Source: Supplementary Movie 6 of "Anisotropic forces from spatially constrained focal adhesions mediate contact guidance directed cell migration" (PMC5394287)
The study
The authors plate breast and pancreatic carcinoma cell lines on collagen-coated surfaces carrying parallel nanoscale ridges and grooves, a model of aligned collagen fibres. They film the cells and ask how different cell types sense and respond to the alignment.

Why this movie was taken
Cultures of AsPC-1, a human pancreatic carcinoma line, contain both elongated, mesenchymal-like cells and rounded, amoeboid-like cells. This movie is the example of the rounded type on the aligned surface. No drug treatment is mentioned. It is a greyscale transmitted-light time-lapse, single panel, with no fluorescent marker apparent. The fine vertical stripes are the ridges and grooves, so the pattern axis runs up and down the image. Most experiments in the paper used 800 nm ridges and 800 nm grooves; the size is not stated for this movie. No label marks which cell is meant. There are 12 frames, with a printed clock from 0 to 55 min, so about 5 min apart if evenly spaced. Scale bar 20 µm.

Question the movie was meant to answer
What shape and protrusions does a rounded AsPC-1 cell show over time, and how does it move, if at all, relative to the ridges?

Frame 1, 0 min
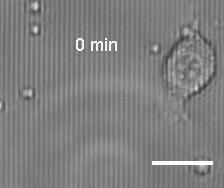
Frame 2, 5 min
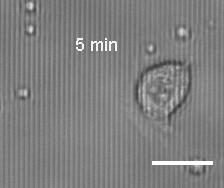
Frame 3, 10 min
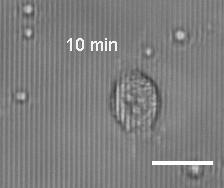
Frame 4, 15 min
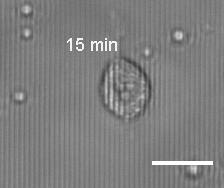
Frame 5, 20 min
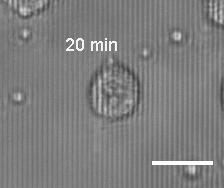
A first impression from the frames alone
Cross-ridge movement ratchets one way while along-ridge movement keeps reversing. Frames: after correction with the stationary particles, the central cell appears to shift toward the same side of the ridge pattern in all 11 intervals, although the smallest steps are close to measurement error. Its along-ridge component changes sign several times (10-15, 25-30, 30-35 and 45-50 min). Net travel is therefore mainly perpendicular to the cue that should guide it. Knowledge: parallel ridges favour an axis, not a direction, and usually favour travel along that axis. Inference: the two axes may be controlled separately. Competing ends along the ridges could cancel, while a persistent polarity, or an outside bias such as a gradient, tilt or flow, carries the cell sideways. Successive steps are not independent and this is one cell.

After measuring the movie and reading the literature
Round cell crosses ridges, probably by ordinary wandering
One rounded pancreatic cancer cell really did move sideways across the ridges for 55 minutes, but 21 other rounded cells in one other movie gave no clear sign that heading is kept longer across ridges than along them, and the paper already plots such unguided tracks.

Parallel ridges offer a cell an axis to follow. Elongated carcinoma cells follow it; the rounded AsPC-1 cell here does not. The first reader saw it move to one side across the ridges at every step while reversing along them, and suggested separate control of the two axes. Flat-surface and rotated-chip tests, which would settle the cause, cannot be run on the movies available.

The observation holds in this one cell. After drift correction with stuck particles, 11 of 11 cross-ridge steps go left, 3 of them near measurement error, while along-ridge steps change sign four times. Net travel is 38 µm across and 13.5 µm along. Total distance, though, is about equal (38 and 43 µm), and any axis in a 24-degree band scores 11 of 11, with the exact ridge normal near its edge.

The interpretation is not supported by the other rounded cells that could be counted: 21 tracks in one field of Movie 5. Steps keep their sign 76% of the time across and 73% along (p = 0.64; difference 0.03, interval -0.06 to 0.13). Among the 10 fastest it is 79% and 80%. Net travel is larger across in 9 of 21. The method sees guidance when present: 14 of 15 MDA-MB-231 tracks run mainly along the ridges.

Some measurements lean the other way. Long one-way runs are commoner across (9 of 21) than along (4 of 21), though the paired comparison gives p = 0.27 and the peak lies near the stage-drift direction instead of the ridge normal. Drift itself is uniform over the panel. Shuffling the main cell's own turns gives such a run in 2% on this axis or 4% on either, so it is uncommon, but the axis was chosen after the fact. The cell is also fast: 67 µm/h against a Movie 5 median of 13 and maximum of 55. A small effect is therefore not excluded.

An outside push remains the main rival, at about 15%. Neighbours move fast and some go down together, but the left neighbour does not share the leftward course.

The paper already reports the main point: directional bias of amoeboid cells is strikingly lower, with tracks in all directions and an orientation index near zero (Fig. 7q,s). Amoeboid T cells likewise ignore adhesive lanes (PMC10557721).

Seen: one real sideways track, and no significant axis difference in 21 others. Inferred: ordinary persistent wandering. Untested: polarity, protrusion competition and any outside gradient.

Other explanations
(1) Outside bias such as flow, tilt or gradient (about 15%). For: the right neighbour goes left (-7.2, +0.1, -3.7 µm); at 50-55 min 2 of 2 objects at the right move down about 9 µm while the central cell moves down 8 µm; this field is fast. Against: the left neighbour goes down about 20 µm per frame with +0.5 and +1.1 µm in x; at 30-45 min the central cell moves up while the right neighbour moves down; stuck particles do not move (positions and identities read by hand). Untested by rotation. (2) Axis-specific control: cross-ridge polarity with competing along-ridge ends (about 5%). For: this cell's signs; the 9 vs 4 of 21 long runs. Against: sign persistence alike on both axes in all 21 and in the 10 fastest; peak not on the ridge normal. No protrusion or polarity marker was measured, so the mechanism is untested. (3) Drift or segmentation artefact (about 3%). Against: drift is 13.5 of 128 px and the raw track has the same signs.

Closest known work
Nearest: PMC5394287 (source, opened): same cells and surface, near-isotropic amoeboid tracks. Left as new: only a per-axis persistence comparison, which came out without a significant difference. PMC10557721 (opened): control amoeboid T cells random-walk with no detectable alignment to 1 µm ICAM1 lanes; same principle, different cell and cue. PMC12137650 (opened): anisotropic persistent random walk of T cells on corrugated surfaces, with perpendicular turns to cross hills; axis-based persistence is an existing framework, larger curved topography. PMC7850500 (abstract only): amoeboid motion as a persistent random walk at long times.

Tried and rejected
Gradient thresholding failed on the stripes and was replaced by a polar contour. Particle D locked onto the scale bar and was dropped. Registration of the Movie 5 debris region was replaced by tracked debris, 11 of 13 agreeing. Suspecting a drift error in Movie 5, I tracked specks across the whole panel: most static ones, left and right, moved about (-5, +2) px, so drift is uniform; scaling the correction from 0 to 1.2 keeps sign persistence at 0.74-0.78 across and 0.70-0.73 along, but changes the count going left from 15 to 6 of 21, so the side count depends on the correction. MIA-PaCa-2 gave a higher along-ridge sign persistence (0.57 vs 0.43, p = 0.04), MDA-MB-231 the same values without significance (p = 0.12), and MDA-MB-468 no difference, so the sign measure alone is a weak detector; net direction is the stronger one.

